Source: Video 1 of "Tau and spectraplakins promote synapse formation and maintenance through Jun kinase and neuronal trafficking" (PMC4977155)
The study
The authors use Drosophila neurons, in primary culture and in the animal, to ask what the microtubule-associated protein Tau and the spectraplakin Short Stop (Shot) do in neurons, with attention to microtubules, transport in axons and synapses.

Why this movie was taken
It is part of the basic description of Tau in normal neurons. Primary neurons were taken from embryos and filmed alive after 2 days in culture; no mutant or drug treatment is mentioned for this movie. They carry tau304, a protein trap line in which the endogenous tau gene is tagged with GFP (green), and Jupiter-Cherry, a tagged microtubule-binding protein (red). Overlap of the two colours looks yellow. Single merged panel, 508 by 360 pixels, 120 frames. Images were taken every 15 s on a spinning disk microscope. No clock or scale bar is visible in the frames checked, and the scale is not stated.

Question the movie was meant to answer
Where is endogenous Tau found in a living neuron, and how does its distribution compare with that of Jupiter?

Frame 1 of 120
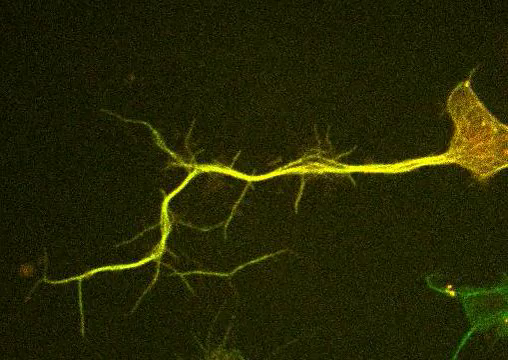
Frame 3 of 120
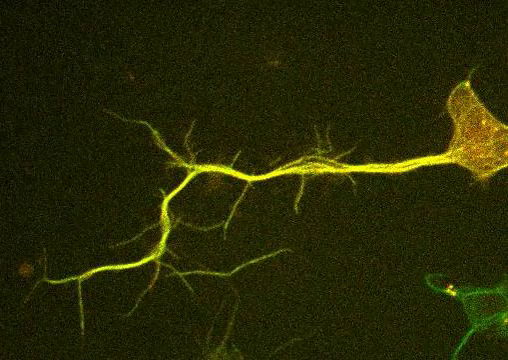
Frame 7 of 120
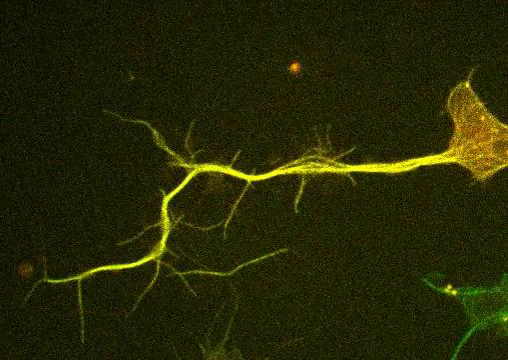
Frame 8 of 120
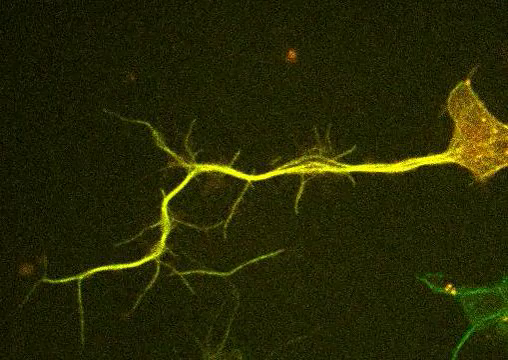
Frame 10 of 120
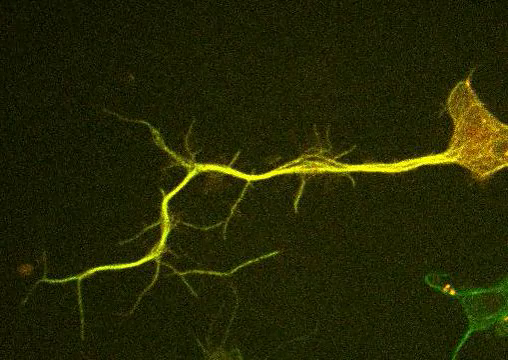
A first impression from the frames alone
Microtubule content inside thin branches changes in about twofold steps while the branch tip stays put. In two thin branches Tau and Jupiter fall together to about half at a point that moves outward and back along the branch while the tip barely moves. In the hanging branch the step shifts inward by frame 7, nears the tip by frame 51 and is back below mid-branch by frame 77. In the longer lower branch it runs out by frame 30, shrinks back by frame 39 and surges again near frame 82. The steps are seen. That each marks one microtubule, or a small group, growing, shrinking or sliding beside another that reaches the tip is inference. If so, branch length and polymer number are controlled separately, and Tau loads onto and leaves with single polymers within a frame interval.

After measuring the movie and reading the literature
Thin branches gain and lose microtubules behind the tip
In three thin side branches of one living fly neuron, the inner part is about twice as bright or more as the outer part in both microtubule markers, and the border shifts over minutes while a dimmer strand goes on reaching the tip, as if one or a few microtubules lengthen and shorten beside another.

What cannot be decided comes first. Tubulin, growing ends and actin were not imaged, frames are 15 s apart, and there is one neuron and no second movie. Single microtubules, the mechanism and any separate control of branch length are therefore untested.

What is seen: in 3 of 6 usable thin branches, Tau and Jupiter drop together to about half or less at a border, and the border moves while a dimmer strand continues to the tip. The first reader found two; I found a third, top left, where the border creeps outward 12-15 pixels over the last 15 min with a fixed tip. Borders fitted independently in the two colours agree in the hanging branch (r 0.86) and lower branch (r 0.75). A simulated fixed edge scatters by at most about 1 pixel, against movements of 15-20. The branch base does not follow, and the outer part is no wider, so focus is unlikely. The other three branches are either unclear (one) or move only their tip (two).

What went against the reader: the lower branch is nearer three levels than one twofold step, and a ramp fits better in 75 of 120 frames. In its third excursion Jupiter brightens, but its border does not follow Tau's. The hanging tip advances about 12 pixels, the lower tip dips early, and the lower tip and border are weakly correlated.

The best reading is that one microtubule, or a small group, changes length or position beside another that reaches further. One clear event, in which a 10-pixel stretch brightens in both colours within 15 s, is compatible with known fly growth of about 0.14 um/s if a pixel is about 0.1 um, which is inferred. But the top-left border is far slower than that, and many returns take minutes; sliding, repeated rescue or changed marker binding remain possible. My idea of a fixed stopping point did not hold: 3 of 3 returns agree in the lower branch, but a fixed shoulder there could cause this, and the hanging branch is uneven. A fast-out, slow-back rule also holds in only one branch.

The paper uses the movie to say that Tau looks microtubule-like and overlaps Jupiter; Figure 6A is a still of apparently the same cell, with no branch dynamics. The nearest paper I opened, PMC6884004, follows Eb1 comets entering filopodia of the same kind of neuron; PMC5397401 does so in fish. What remains is a view of the marked lattice, and of the strand that stays, in three branches of one cell: a new case of a known kind.

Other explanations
1. Sliding or transport of a microtubule (15%). For: slow creep of the top-left border, slow returns; sliding is known in fly neurons. Against: bright spots in the inner hanging and top-left branches stay put, weak because markers exchange. Untested without photoconversion. 2. Tau/Jupiter binding changing on a constant lattice (10%). For: Tau envelopes are described (abstract only); Jupiter rose less than Tau in the third lower excursion and Tau/Jupiter ratio is 1.25-1.43 outside v 0.96 inside there. Against: both markers change at the same border in the others. Untested without tubulin. 3. Outer part is soluble or weakly bound marker in a microtubule-free tip (4%); the border would still be a real end. 4. Focus or tilt (3%): outer FWHM 2.8-3.0 v inner 2.8-3.5 px, base unchanged; no z-stack. 5. Noise, drift, bleaching, compression (under 1%): checks.

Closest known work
Nearest opened: PMC6884004 (passages), fly primary neurons: Eb1 comets (about 0.14 um/s) enter growth-cone filopodia and mostly die at the tip. Same cells and exploratory microtubules; it follows growing ends, not lattice markers over 30 min beside a persisting strand. PMC5397401 (opened), zebrafish sensory axons: EB3 comets invade stable filopodia about 0.1 per min; same kind, ends only. PMC8496546 (opened): EB1 in fly dendrite terminals; dendrites, comets only. PMC9635824 (opened): microtubule density cycles and retrograde flow in vertebrate neurites over hours; bulk arrays. PMC4739764 (opened): sliding in fly neurons. PMC5090033 (opened): review of plus ends. PMC12933142 (opened): same tau304 line, Tau amount on axonal microtubules, no branch dynamics in passages read. PMC8284659 (opened): no match in passages read. What is left as new: endogenous Tau and Jupiter showing two lattice levels with a moving border in side branches. Older work on labelled microtubules in axon branches is recalled only; searches did not return it, so it may already cover this.

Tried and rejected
Rejected: drift (about 1 px, corrected), bleaching (base down 4-8%), saturation, focus, fit noise. Dropped from my first draft: a local rescue site and a general fast-out, slow-back rule (uneven). Not proven: whole-number levels (440/340/150; 374/325/168-198). Not used: two traces that ran off the branch.

